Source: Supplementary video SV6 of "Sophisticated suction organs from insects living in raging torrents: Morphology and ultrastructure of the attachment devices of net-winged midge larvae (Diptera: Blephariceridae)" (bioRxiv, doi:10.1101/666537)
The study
The authors describe the suction organs that net-winged midge larvae (Liponeura) use to hold on to rocks in fast alpine streams, using electron and confocal microscopy, X-ray micro-tomography and live imaging. Each organ has a disc that touches the surface, a central muscle-driven piston that can be raised or lowered, and a V-shaped cut at the front of the disc, the V-notch, bordered by membranous flaps.

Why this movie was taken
It is part of the live observations of the V-notch region. A live, wild-collected L. cinerascens larva sits on a glass coverslip in a little water and is viewed by interference reflection microscopy in green light (546 nm). There is no stain or fluorescent marker. In the paper's contact images, black means close contact with the glass; lighter areas are further away. Single grey-scale panel; no structures are labelled. Scale bar 30 µm. Frame interval and playback speed are not given.

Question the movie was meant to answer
Do the membranes around the V-notch move, and is any movement related to what the piston does?

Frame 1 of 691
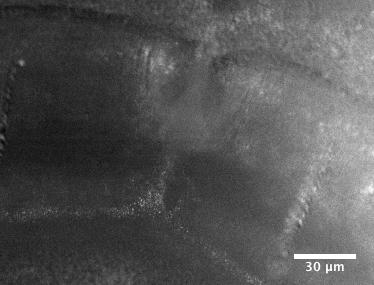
This is the front edge of one suction organ, seen through the glass it is pressed against. The disc is a flexible cuticular cup, and muscle can raise the piston at its centre. When the disc margin is sealed, raising the piston lowers the pressure in the chamber, so the surrounding water pushes the disc onto the surface. In the related Hapalothrix and Liponeura, more of the disc comes into close contact when the piston is raised [PMC8565926]. The V-notch interrupts the margin. Its membranous flaps must close well enough to limit leakage, and opening them could let water in and release the grip. The movie asks whether the flaps move, and whether they do so with the piston.

At the start, the dark curved rim lies against the coverslip, with the grainy outer fringe layer beyond it, and is interrupted by a paler cleft about 10 µm wide, the V-notch, leading inward. One half of the disc looks darker than the other, but the light falls off strongly across the organ, so this need not mean closer contact. The finely speckled band deeper in is a concentric ring that bends below the notch; a dim grainy area beyond it is probably the outer part of the inner microtrichia zone, the field of tiny cuticular spines around the central opening. The piston lies behind that opening, outside this field. A wider view of the same organ at the same moments (supplementary video SV4) shows it as a bright, textured structure, so it is probably low, near the glass, and suction is probably weak.

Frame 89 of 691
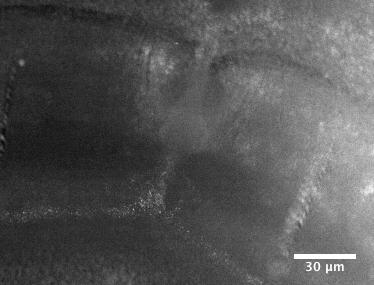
The organ holds almost still over this interval. The V-notch keeps its width of about 10 µm, the disc margin on either side stays put, and the speckled inner band still bends at the same point. The grainy microtrichia zone deeper in stays dim and does not advance, so the broad contact of the disc is unchanged.

One tiny adjustment interrupts the rest, near frame 73. The tip of the paler-side flap darkens in a step, probably settling closer to the glass, and the ribbed radial line in the darker half becomes more distinct at the same moment. In the wider view of these moments (SV4), the piston's image dims briefly around then and recovers within about 20 frames. A slight, short piston movement could have tugged the disc, although one small coincidence is weak evidence.

A nearly stationary notch is what a resting, attached organ would show, since holding on needs no flap motion. This quiet stretch serves as the baseline for judging later movement.

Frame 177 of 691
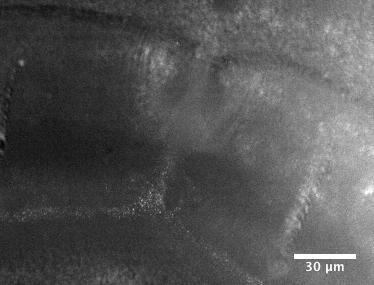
The organ begins to leave its rest state, very gradually, from about frame 120. The rim under the darker half slowly darkens, suggesting that it settles a little closer to the glass, and the grainy microtrichia zone at the deep edge brightens slightly. The V-notch flaps neither part nor clearly close, and the bend in the speckled inner band keeps its place, so the disc is not sliding. The ribbed radial line in the darker half weakens for about 20 frames and then recovers, a small reversible adjustment.

The likely driver is outside this field. In the wider view of the same moments (SV4), the piston, seen through the central opening, starts to dim and blur at about frame 120 and keeps doing so, as expected if muscle is drawing it away from the glass. If so, the first slow rise of the piston comes with the first tightening of the disc's contact, while the notch still looks as it did at rest.

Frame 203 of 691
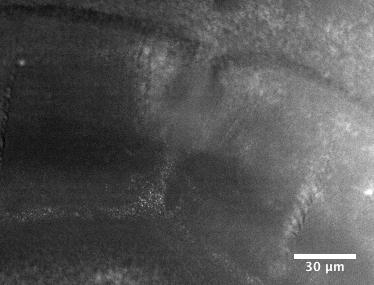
The attached disc now tightens onto the glass, the first large change in this movie. Between about frames 187 and 203 the rim darkens quickly on both sides of the V-notch, and the ribbed radial line in the darker half loses its texture and becomes a plain dark line, as if a pleat had been pressed flat. The grainy microtrichia zone brightens, and its front enters the field from the disc centre, heading toward the rim. More of the inner disc is probably being pressed into contact with the glass.

The notch responds too. The edge of the darker-side flap creeps about 1.5 µm toward its partner and the cleft narrows from roughly 9 to 7 µm, as expected if a falling chamber pressure draws the membranes down and together. The oblique arm of the speckled band begins to fade.

In the wider view (SV4), the piston has continued to blur and dim into this interval, consistent with its being raised. In related larvae, raising the piston brings more of the disc into close contact [PMC8565926], so suction building under a rising piston is the likeliest cause. A focus shift is unlikely, because debris beside the opening stays sharp.

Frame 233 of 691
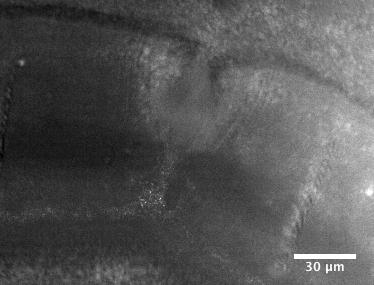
The disc continues to tighten as the microtrichia zone spreads outward: its grainy front advances about 3 µm toward the rim over this interval. The speckled band dims, with its cluster at the bend persisting longest, and the rim darkens further before beginning to level off. A contact front that travels while the rim and the bend hold their places fits a disc being pressed down progressively from the centre, not a disc that slides.

The V-notch membranes are drawn in with it. The dark edge of the flap on the paler side becomes heavier and runs a little further inward, a rounded darker patch takes shape by the opposite flap, and the mouth of the notch narrows slightly. The membranes are therefore probably settling closer to the glass rather than opening.

In the wider view of the same moments (SV4), the piston remains blurred and is losing its texture, as expected if it is held raised or still rising. Tightening flaps would help to keep the lowered pressure from leaking away.

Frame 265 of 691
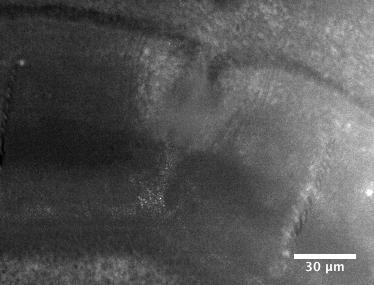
The disc keeps spreading its contact with no sudden step: the grainy front of the microtrichia zone advances another 4 µm or so toward the rim. The arm of the speckled band under the darker half is reduced to separate faint patches, while the cluster at the bend persists, so the cuticle of that ring is changing its height or tilt unevenly as the zone inside it is pressed down.

At the notch, the flap on the paler side keeps its heavy dark edge, the darker patch by the other flap becomes a more slanting streak, and the mouth closes in by a fraction of a micrometre. Fine oblique ridges in the cuticle beside the notch stand out more strongly, probably folds drawn up as the membrane is pulled tight. This is a slight closing, not an opening.

The wider view (SV4) shows the piston still blurred and increasingly featureless behind the central opening. A sustained raised piston with pressure still falling would explain the slow, steady spread.

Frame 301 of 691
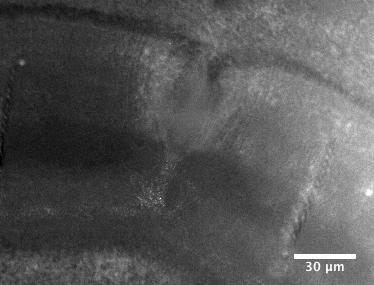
The disc's tightening is levelling off. The grainy front of the microtrichia zone advances only about 2 µm more toward the outer margin, and most of that comes early, while the rim holds its place. Contact seems to have spread nearly as far as the present load can carry it.

The V-notch stays narrow. The flap on the paler side keeps its heavy dark edge, the mouth closes in very slightly, and the oblique fine ridges beside it become more distinct, so the membrane is probably still under growing tension. The speckled cluster at the bend dims a little more.

The wider view (SV4) shows the piston as a smooth, blurred glow that now changes little, consistent with its being held away from the glass. The flaps and the disc settle together as the piston's image steadies, which fits a common cause in chamber pressure, though pressure itself is not measured.

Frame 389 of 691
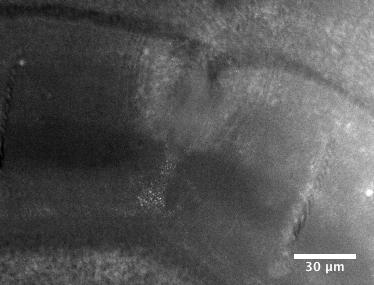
The attached organ has settled into a steady hold. The rim, the V-notch and the radial lines keep their form, and the grainy front of the microtrichia zone creeps only about 1 µm further before stopping. The darker-side flap stays drawn toward its partner, and the paler-side flap keeps its heavy dark edge, so the notch remains as narrow as the tightening left it. The oblique ridges beside it vary from moment to moment without a trend, which speaks for image noise rather than relaxation of the membrane.

The short speckled strip leading to the notch dims slightly, and the patches along the other arm remain faint, so the cuticle there stays in its changed position.

The wider view (SV4) shows the piston still blurred and nearly constant, as expected if it is held raised. A disc under constant load and a notch that stays shut are what a sustained suction grip would look like. The flaps need no visible movement of their own, since a pressure difference across them could keep them pressed down.

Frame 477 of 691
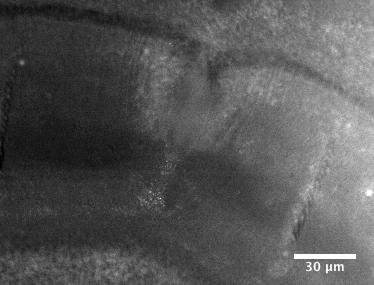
The organ keeps its steady hold, and the V-notch flaps neither open nor close. The rim keeps its course on both sides of the notch and darkens only marginally, the flap edge on the paler side stays in place, and the front of the microtrichia zone does not move. Small changes in the oblique ridges and the speckled strip have no lasting direction, and a brightness jump near frame 427 affects the whole field at once, so it is a lighting flicker rather than movement.

The wider view of the same moments (SV4) shows the piston still blurred and slowly losing what texture remains, consistent with its being held well away from the glass. Contact that stays spread while the piston stays away suggests little leakage through the narrow notch. A steady hold probably needs little flap movement if cuticle stiffness and the pressure difference keep the membranes in place.

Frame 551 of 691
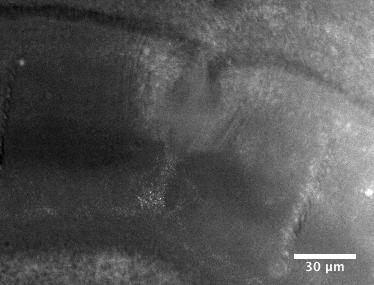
The organ ends its long hold, with the turn coming only near the end of this interval. Until about frame 535 the contact pattern is constant. Then the front of the microtrichia zone stops advancing and draws back about 1 µm from the rim, and the rim loses some of its darkness, suggesting that it eases slightly away from the glass. The speckled strip leading to the notch, which had been fading, grows clearer again. At the notch the two darker streaks beside the flaps become better defined, but the cleft has not opened.

The wider view (SV4) shows the piston at its dimmest and most featureless near frame 540, then starting to brighten and regain texture. It was probably drawn up slightly further and then began to return toward the glass, just as the disc's contact started to shrink. This near-coincidence of piston and disc suggests that falling suction is relaxing the disc; the flaps have so far followed only slightly.

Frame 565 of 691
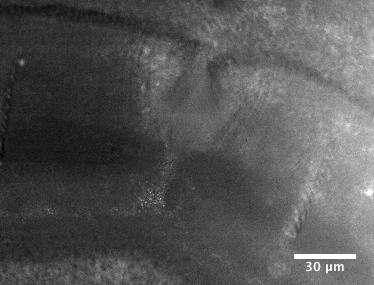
The disc's grip is relaxing, reversing the slow tightening seen earlier. The grainy front of the microtrichia zone withdraws about 2.5 µm from the rim, gradually and without returning, and the rim lightens a little more. The speckled strip extends closer to the notch and patches along the other arm become clearer, so the cuticle of that ring is moving back toward its resting height or tilt.

In the notch, the darker streaks beside both flaps slant around a slightly clearer, paler cleft, and the oblique ridges soften, probably because the membrane is less tense. The mouth of the notch has eased slightly but has not opened.

The wider view (SV4) shows the piston brightening and regaining some texture over this interval, as expected if it is being lowered toward the glass. A lowering piston lets the chamber pressure rise, which would release the inner disc in this order while the rim keeps its course.

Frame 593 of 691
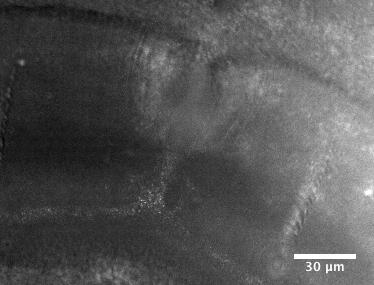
The disc keeps returning toward its earlier configuration, so its slow tightening was largely reversible. The front of the microtrichia zone withdraws about 4 µm further from the rim, and late in the interval the zone itself begins to dim. The speckled arm under the darker half fills in to form a nearly continuous band, and faint specks appear along the oblique arm beyond the bend. This recovery makes one-way cuticle creep an unlikely cause; a changing load acting on elastic cuticle fits better.

The V-notch flaps follow gently. The edge of the darker-side flap eases about 0.5 µm back from its partner, the oblique ridges beside the notch lose contrast, and the rim there lightens, but the mouth has not opened.

The wider view (SV4) shows the piston brightening steadily through this interval, consistent with its slow return toward the glass. The piston, the inner disc and, weakly, the flaps thus change together, as expected if chamber pressure links them.

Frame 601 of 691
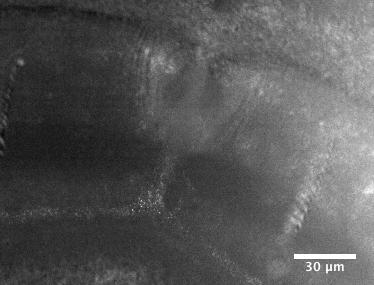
The disc lets go of its tightened contact in its quickest adjustment so far: within about two to four frames at the end of the interval, the rim, the notch membranes and the inner disc alter together. The microtrichia zone, which had been withdrawing and dimming, loses brightness abruptly. The ribbed radial line in the darker half regains its texture, as if a flattened pleat had sprung back. The rim narrows to a thin line under the darker half and fades beside the notch on the paler side, suggesting that it eases from the glass. The paler-side flap loses its crisp dark edge, leaving a broader, softer streak, but the flaps have not swung apart.

The wider view (SV4) shows the piston still brightening here, on the verge of a sudden sharpening of its image, so it is probably moving toward the glass. A rapid loss of suction would produce this simultaneous release. The speckled band and the specks in the darker half stay sharp as it happens, so a simple focus shift does not explain it, although the disc shifts by a fraction of a micrometre.

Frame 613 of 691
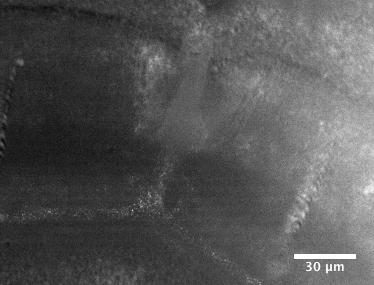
The V-notch now opens, the first unmistakable flap movement in this movie. The notch keeps its narrow form for most of the interval, then its membranes part abruptly, between frames 611 and 613. The flap on the darker side swings about 5 µm away while the opposite flap hardly moves, and the cleft midway along the notch widens from about 8 to 13 µm, leaving a broad pale channel from the outer margin inward. The folds beside the moving flap lose their parallel lines and become a grainy strip, as if the cuticle there had been pulled aside or tilted.

The bend in the speckled band shifts by well under a micrometre, so whole-disc sliding or a focus change cannot explain this local parting. Its abruptness suggests muscle pulling on the notch: in Hapalothrix, a pair of apodemes on the V-notch mediates its muscle-controlled opening [PMC8565926].

The microtrichia zone finishes its retreat at the start of the interval, and in the wider view (SV4) the piston brightens and sharpens suddenly by about frame 603 and keeps sharpening, as expected if it is coming down. The notch therefore opens about ten frames after the disc's tight contact was released, while the piston is probably still descending. Inflow of water is not visible, and the disc has not detached.

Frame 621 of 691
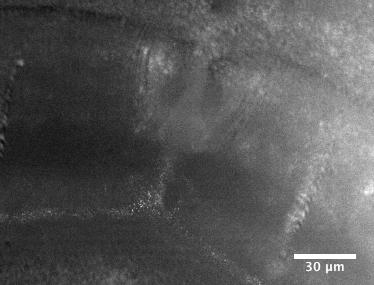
The V-notch largely closes again, so its opening was a brief excursion rather than a lasting release. The flap on the darker side swings back toward its partner within about four frames and then slows, narrowing the pale channel from about 13 to 10 µm, the width the notch had at rest. The darker half's rim again reaches further toward the notch mouth, and the folds beside the flap regain some of their parallel lines, as expected if cuticle that had been pulled aside is springing back. A short muscle pull followed by elastic recoil would explain this.

The disc stays attached, and the microtrichia zone stays withdrawn, so closing the notch has not restored the tight contact. In the wider view (SV4), the piston goes on brightening and sharpening as the flap returns, consistent with its being low and near the glass. The flap therefore swings shut without the piston reversing: the two do not move as one piece, and the opening is more likely a separate muscle action timed to the piston's descent. In Hapalothrix an opening of the V-notch often precedes detachment [PMC8565926], but no detachment follows here within this interval.

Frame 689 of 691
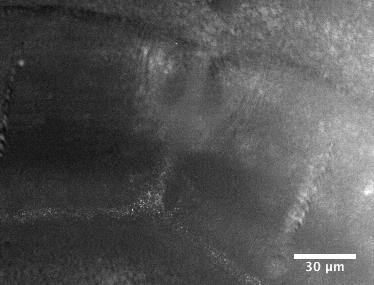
The organ returns to a quiet hold after the brief opening, and the V-notch stays as narrow as it was at rest, about 9 µm midway along its length. The two dark streaks flanking the cleft keep their spacing, and the flap on the darker side does not swing out again. With the rim and the bend in the speckled band also in place, the disc has neither slid nor detached.

The tight contact does not come back: the microtrichia zone stays withdrawn and dims slightly more, the rim stays thin, and the ribbed radial line keeps its texture. The speckled band is continuous again. The disc as a whole thus rests much as it did at the start.

The wider view (SV4) shows the piston bright and textured, sharpest around frame 640 and only slightly less so afterwards, as expected if it stays low. The organ probably holds on here with weak suction, so a closed notch does not by itself mean a strong grip, and a lowered piston does not require an open one.

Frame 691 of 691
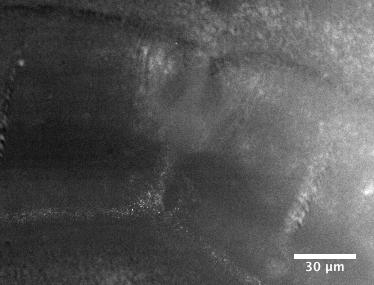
The organ does not visibly change over these last two frames: the V-notch stays nearly closed, the rim keeps its course on both sides, and the bend in the speckled band holds its place, so the disc is still attached as the movie ends.

The oblique ridges beside the paler-side flap and the folds by the opposite flap vary in sharpness between the two frames, which is image flicker rather than cuticle movement.

The brief opening and return of the flap remains the one abrupt parting of the notch, and it did not make the disc let go. The microtrichia zone is still withdrawn, so the organ finishes in the same weakly pressed state in which it began.

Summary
The net-winged midge larva holds on with a flexible cuticular disc. When its margin is sealed, raising the central piston should lower the pressure beneath it, and the V-notch flaps must limit leakage. The piston lies outside this field, but supplementary video SV4 is a wider view of the same organ at the same moments and shows it through the central opening. The disc rests until about frame 120, with one tiny step near frame 73. The piston's image then dims and blurs, probably because it is raised. From about frame 187 the disc tightens: the rim darkens, a ribbed radial line flattens and a grainy front, probably of the inner microtrichia zone, spreads about 10 µm toward the rim by frame 300. This state holds to about frame 540, then reverses as the piston's image returns. At frames 599–603 the contact is released abruptly and the piston's image brightens and sharpens. Between frames 611 and 613 the notch opens as the darker-side flap swings about 5 µm away; it largely closes by frame 621 and stays narrow to frame 691. The disc never detaches. No frame interval is given, so durations in seconds are unknown.

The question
The movie, read with the wider view, answers yes for movement and gives a probable but incomplete answer on the piston. The membranes move in two ways. First, they shift slightly with the disc: during tightening the darker-side flap creeps about 2.5 µm toward its partner, the paler-side flap edge darkens and the mouth narrows from about 10 to under 7 µm, and this reverses over frames 541–611. These slow changes follow the piston's probable rise and return. Second, the darker-side flap opens abruptly, about ten frames after the contact is released and while the piston is probably still descending, and swings back without any reversal of the piston. The opening is thus timed to piston lowering but is not rigidly tied to it. Piston height is inferred from brightness and focus, not measured. Elsewhere in SV4, tight contact spreads and withdraws four more times. A similar wide notch follows at least one of these withdrawals, but none is evident at two others, where a brief opening could have been missed.

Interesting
First, the notch opens after the tight contact has already been released. The opening therefore did not cause that release here; it may vent remaining suction or prepare a step. In Hapalothrix, opening often precedes detachment [PMC8565926]. I am confident of the order, less of its purpose. Filming complete steps with a pressure sensor in the substrate would test it.

Second, the opening is one-sided and small: one flap moves about 5 µm and its partner hardly at all. In supplementary video SV5, another view of a notch, both sides part by roughly 40 µm. This may be a partial or asymmetric pull by the notch muscles, or one flap may be held more firmly. I am fairly confident of the asymmetry, but not of its cause. Repeated openings in several larvae, with the muscles traced by micro-tomography, would help.

Third, the contact spreads slowly from the centre but ends with a snap. Slow spreading could reflect water being squeezed from beneath the disc or a slowly rising piston; the snap suggests that the seal or the suction fails suddenly. My confidence in this explanation is low to moderate. Imaging at several wavelengths, to turn interference into height, with tracer beads in the water, would separate these.

